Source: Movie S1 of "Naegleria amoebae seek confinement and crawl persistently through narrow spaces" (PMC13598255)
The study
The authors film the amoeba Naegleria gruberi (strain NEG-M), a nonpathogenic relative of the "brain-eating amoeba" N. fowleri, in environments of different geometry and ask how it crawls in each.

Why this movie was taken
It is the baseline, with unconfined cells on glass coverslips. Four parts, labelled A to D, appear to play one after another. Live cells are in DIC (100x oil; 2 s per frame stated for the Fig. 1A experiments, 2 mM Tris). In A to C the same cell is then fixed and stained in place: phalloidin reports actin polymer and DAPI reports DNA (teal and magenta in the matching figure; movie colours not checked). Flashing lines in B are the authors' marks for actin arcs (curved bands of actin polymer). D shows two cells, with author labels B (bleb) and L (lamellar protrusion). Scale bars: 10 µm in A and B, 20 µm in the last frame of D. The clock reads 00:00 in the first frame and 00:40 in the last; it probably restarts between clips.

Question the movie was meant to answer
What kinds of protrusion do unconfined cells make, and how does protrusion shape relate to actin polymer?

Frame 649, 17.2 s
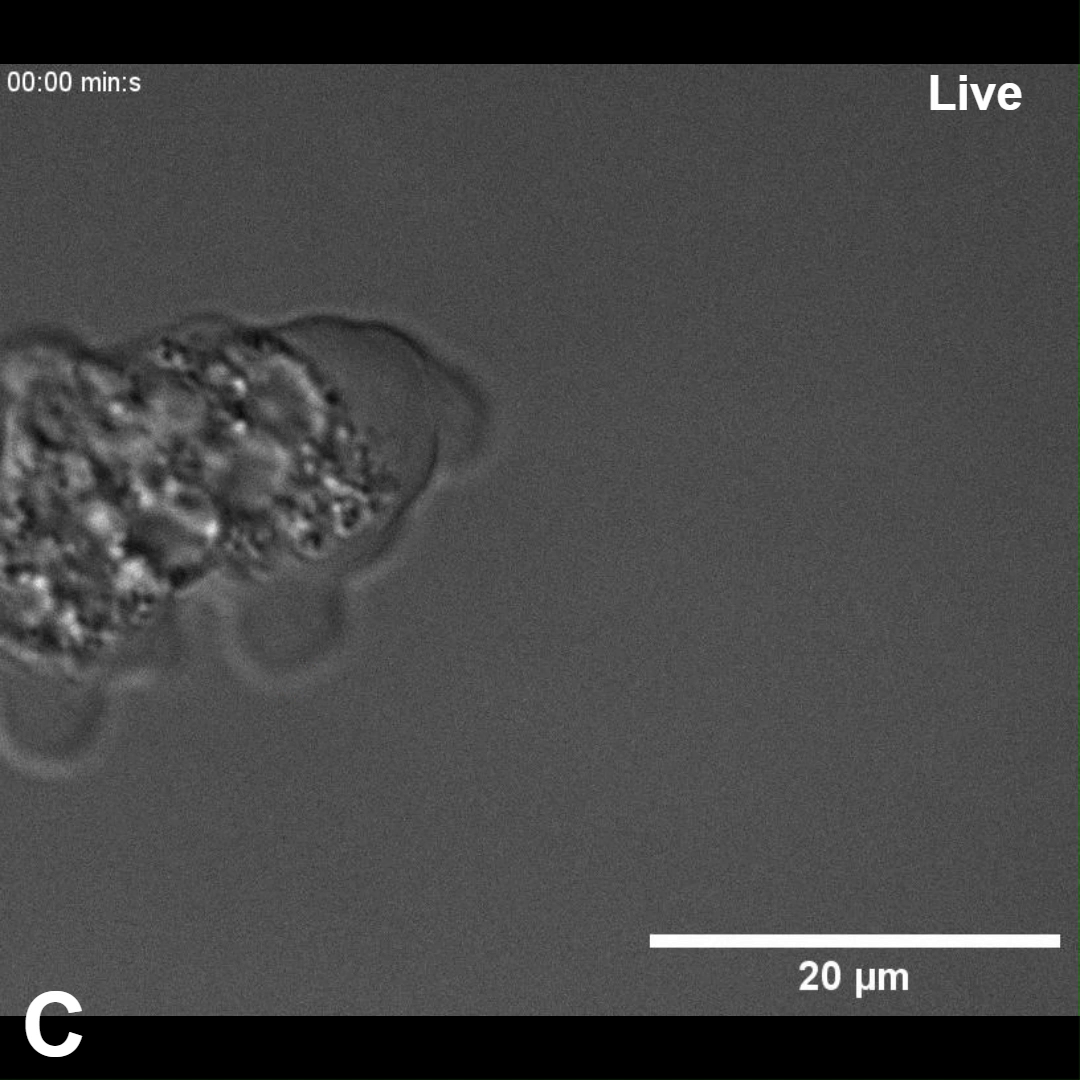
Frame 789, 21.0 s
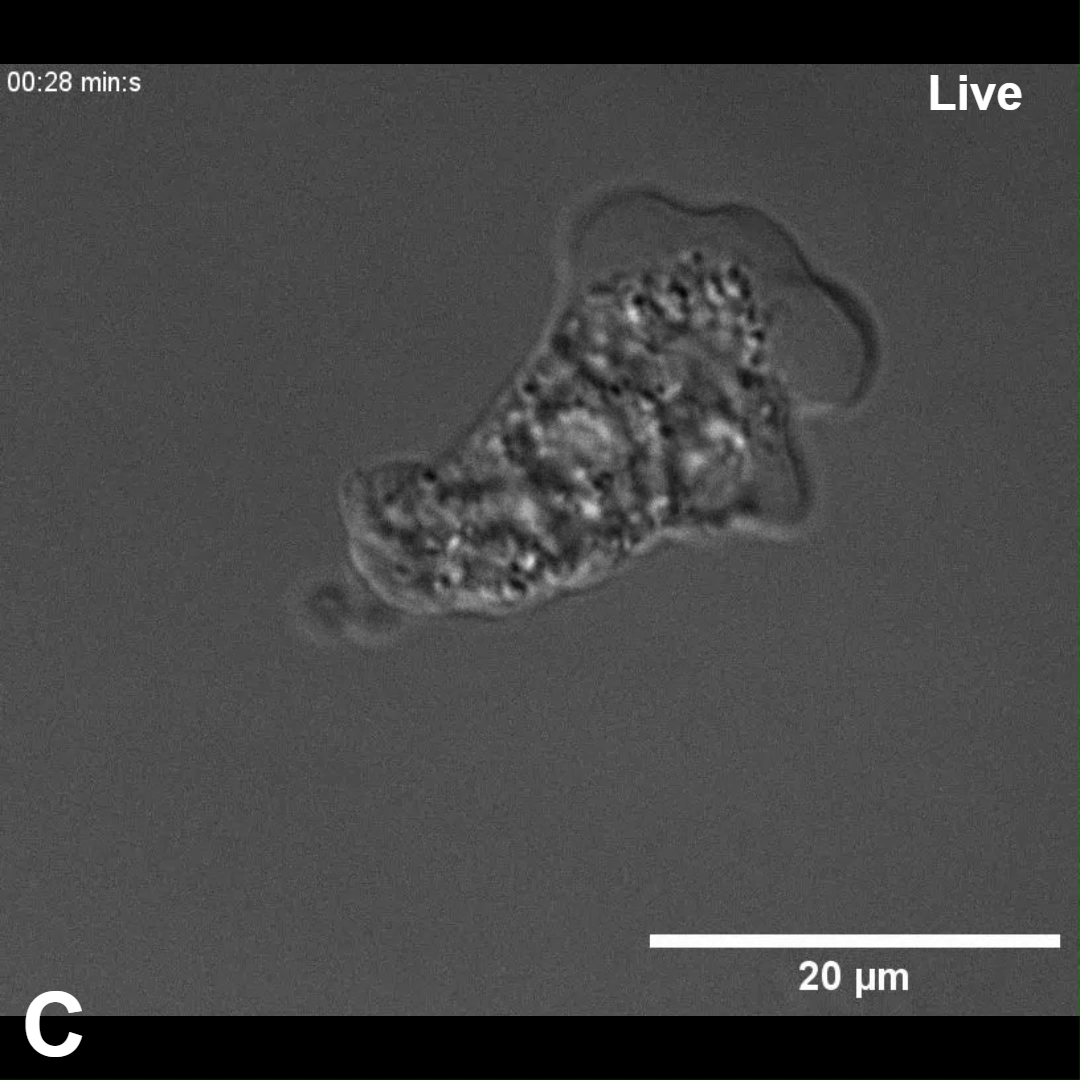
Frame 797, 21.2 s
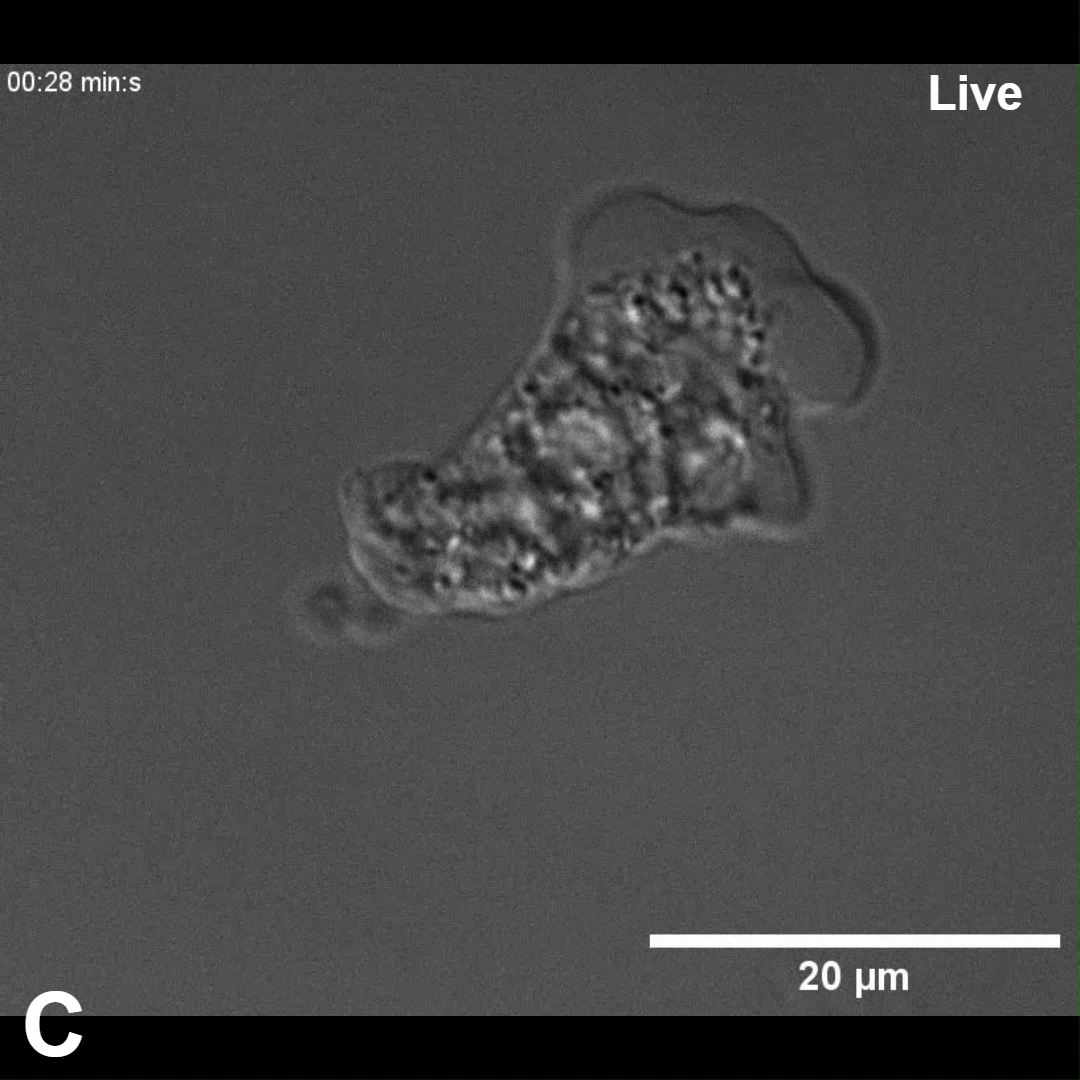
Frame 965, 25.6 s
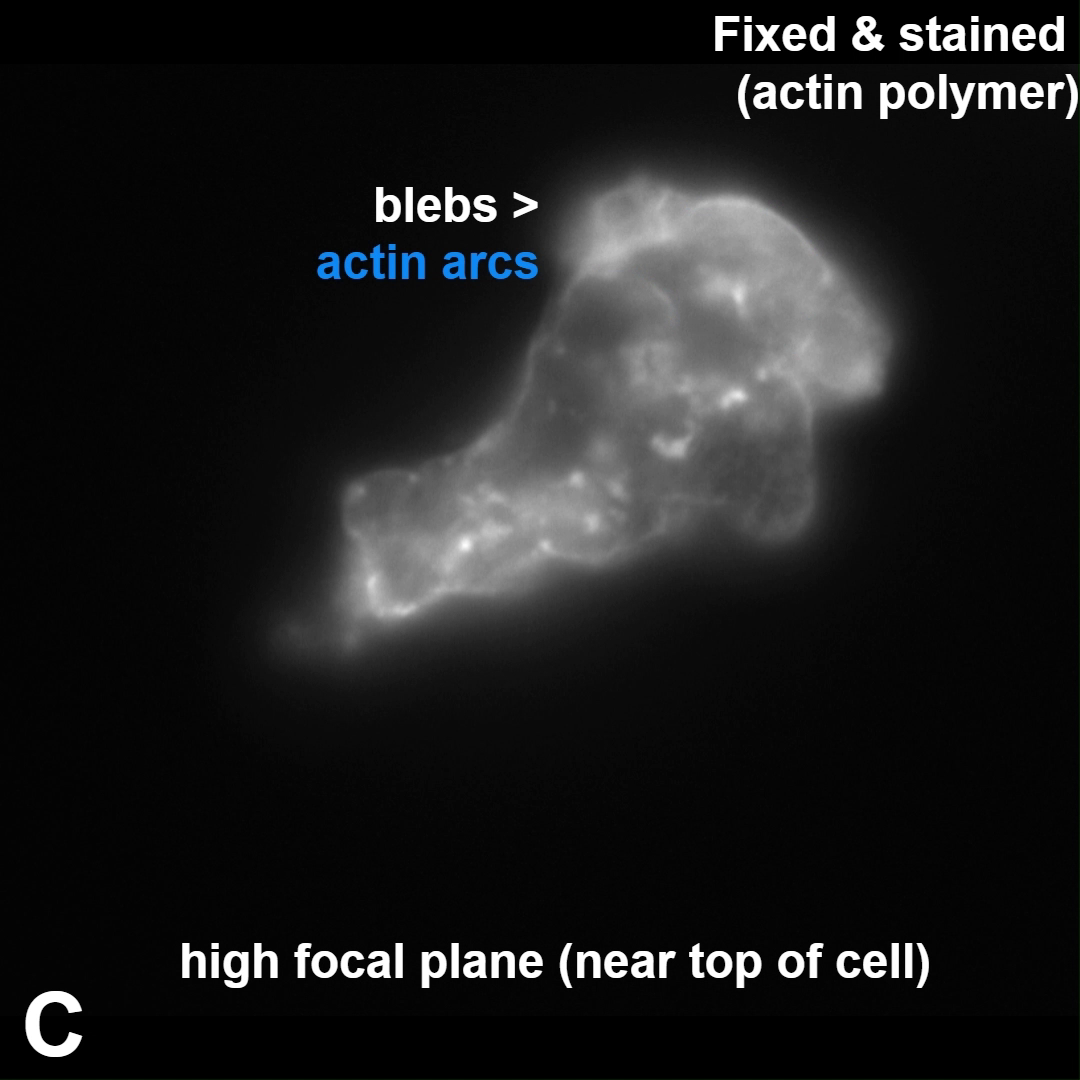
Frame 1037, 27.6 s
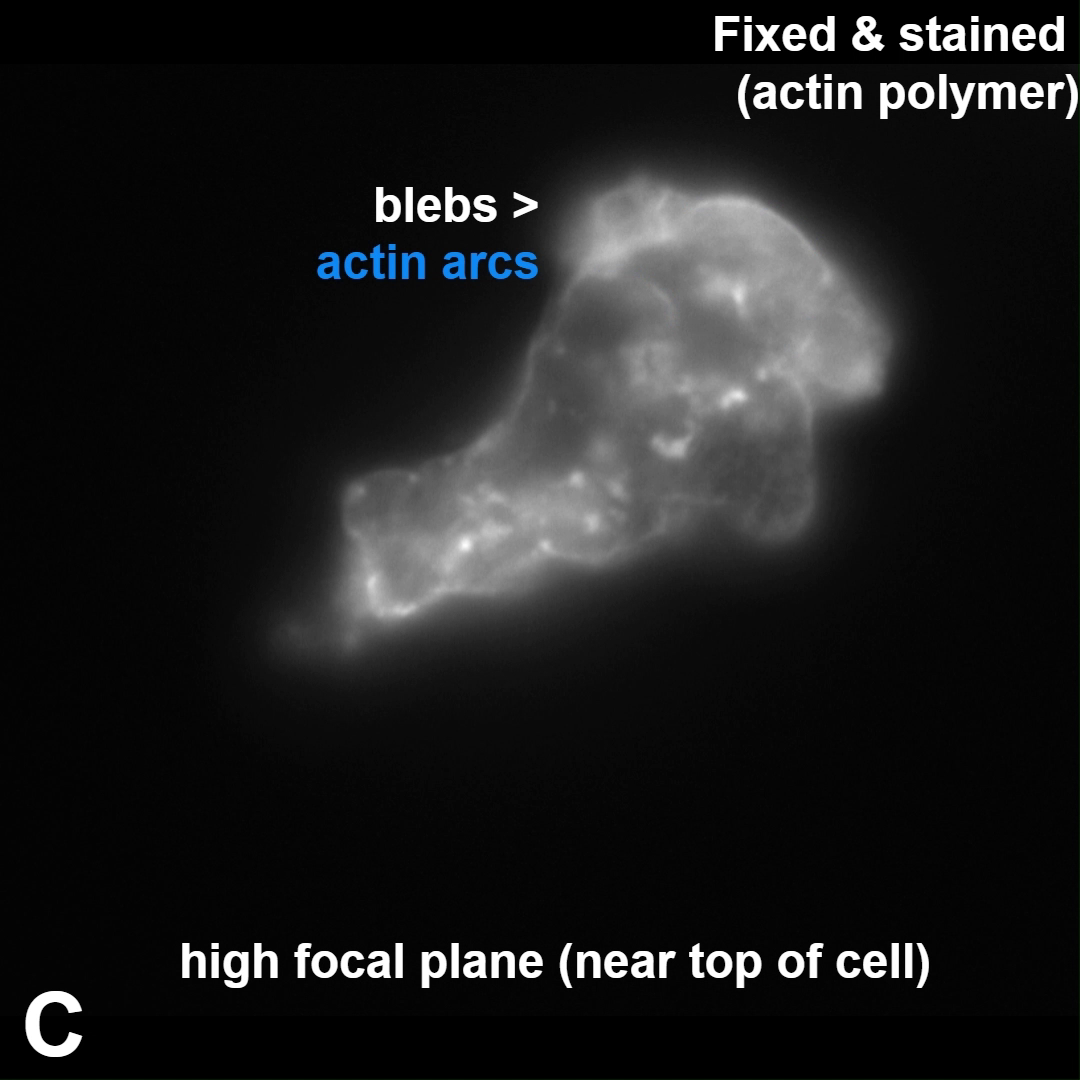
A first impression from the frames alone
Two protrusion types stacked at one front: a lamella on the glass with blebs above it. Seen: phalloidin fills the front near the glass, unevenly and densely. Near the top of the same region the cell shows smooth rounded outlines with nested arcs. The authors label the two planes lamellar protrusion and blebs. Inference: adhesion may favour sheet assembly below, while membrane free of the glass detaches above, so protrusion type could be set by height as well as by time or cell state. Widefield blur and a single fixed cell leave open that one lobed front is being viewed at two focal heights.

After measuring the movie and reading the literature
Lamella below, blebs above: labelled, not shown stacked
In one fixed amoeba the authors label a sheet near the glass and blebs higher up, but the front is almost equally actin-rich in both pictures and has nearly the same outline, so these images do not show blebs sitting on a sheet or that height decides which kind of protrusion forms.

The tests this claim needs cannot be run here: optical sections through a live front with actin and membrane markers, a measure of adhesion, and where each bleb starts. The material is one fixed cell in two widefield pictures.

Naegleria crawls with actin-filled lamellae and with blebs, where membrane pulls off its cortex and leaves a curved actin remnant. The first reader asked whether the two are stacked at one front and whether height chooses the type.

The pictures show the same cell in register (IoU 0.95). Near the glass there is a dense, uneven actin cap, 1.58 times the body. In the high plane that ratio is still 1.54, and the cap outline moves by a median of only 0.15 um at 41 points. So neither an actin-poor front nor a separate upper lobe is seen. The contrast with the dim neighbouring lobe, sideways, is larger than the contrast with height.

The arcs are weaker evidence than they look. The long outer one follows the cell edge and is in both planes, stronger in the high plane at 12 of 21 points. The inner one is stronger there at 7 of 13, six of them a continuous right-hand stretch; even that is no stronger than many random interior structures. Hand-drawn profiles had made it look clearer. A faint upper band on one side is therefore real but modest; reading it as old bleb cortex is inference.

Out-of-focus light from the bright sheet contaminates the high plane, so a thin actin-poor bleb above is not excluded. A control separated lamella cell A clearly (155 against 48) but gave bleb-cell lobes of 33-122 against 40: brightness in one plane is a poor classifier.

In live DIC the same front advanced by smooth, rounded caps before motion stopped. Blebs that later refill with actin would also leave an actin-rich front with arcs; this is untested too.

No repeat is available: Movies S2 and S3 have no actin channel.

The source already reports the observation. Its Movie S1C legend places a lamellar protrusion towards the bottom and an arc and cortex consistent with blebbing towards the top. I found no height or adhesion rule in the passages read. Fig. 1A could not be opened; Fig. S2 was viewed. Coronin-null Dictyostelium shows that rounded fronts off the glass can be full of actin. What remains new is only an untested idea from one cell.

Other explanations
1. True stacking as labelled (lamella below, blebs above). For: inner band stronger in the high plane on its right part (6 consecutive of 13 points); the authors saw the sample. Against: 7 of 13 overall is near even, no drop in cap actin, no separate upper outline. About 25%.
2. Adhesion or height sets type (first reader's inference; a subset of rival 1). For: nothing in this movie; elsewhere Dictyostelium under load blebs and loses paxillin spots. Against: 1 fixed cell, no measure of adhesion, z or bleb start; contrast is larger sideways than with height. About 5%.
3. Focus and display alone, no real difference. For: blurred, rescaled low plane explains 97% of high-plane variance, mostly the silhouette; arcs near even by count (12 of 21, 7 of 13); the inner arc is within the range of random interior structure. Against: the right part of the inner arc is sharper in the high plane, which blurring the low plane does not give. About 10%.
4. Change of shape or actin during combined fixation and staining (method). For: the stained edge lies outside the last DIC edge in places. Against: the lobes are recognisably the same. A contributor; not separately testable.

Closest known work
Nearest: PMC13598255 (opened, source) states the same bottom-lamella/top-bleb description of this very cell; left over are only the measurements here and an untested height rule.
PMC12687775 (opened, preprint): same text.
PMC13064307 (opened, passages): coronin-null Dictyostelium with rounded clear fronts full of F-actin, formed off the glass, with xz/yz sections and RICM. Same caution that rounded fronts can be actin-rich; mutant, other species, no stacked claim.
PMC7007555 (opened, passages): Dictyostelium under load switches from pseudopods to blebs, with actin arcs and fewer paxillin spots; a difference between conditions, not heights in one front.
PMC9986612 (opened, passages): light-sheet of Amoeba proteus, dorsal and ventral membranes differ; no bleb/lamella partition.
PMC5010735 (opened, passages; little relevant): zebrafish cells alternate blebs and actin-rich protrusions.
Not opened, search abstract only: PMC4773234 (lamellipodia with blebs at one leading edge); PMC7425996 (adhesion stimulates Scar/WAVE phosphorylation).

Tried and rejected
My first statement that the inner arc is about twice as strong in the high plane rested on selected profiles; sampling along the arc gave only 7 of 13 points, so it is narrowed to the right-hand part. The third profile showed no difference (15.1 both), and the Hessian score was higher in the low plane (0.046 against 0.034), though both touch the cell edge or cap. Outer arc, mixed measures: Hessian favours high (0.062 low, 0.086 high), two line profiles favour low (55.3 against 41.4; 38.0 against 36.1), sampling is near even (12 of 21). Third arc: profile peaks in different places (2.05 um high, 3.28 um low), 3 of 4 points higher in the high plane; too short to class. Blur-fit R2 0.97 is dominated by the silhouette and its window cut the top of the cap. Fine texture of the cap is only slightly higher in the low plane (0.065 against 0.055). Control for brightness: lamella cell A front 155, body 48; bleb cell B lobes 33-122, body 40, so B's lobes are not uniformly actin-free and brightness in one plane classifies poorly. Live-area segmentation is coarse. A check failed part-way; a check returned nothing and was rerun as a check.

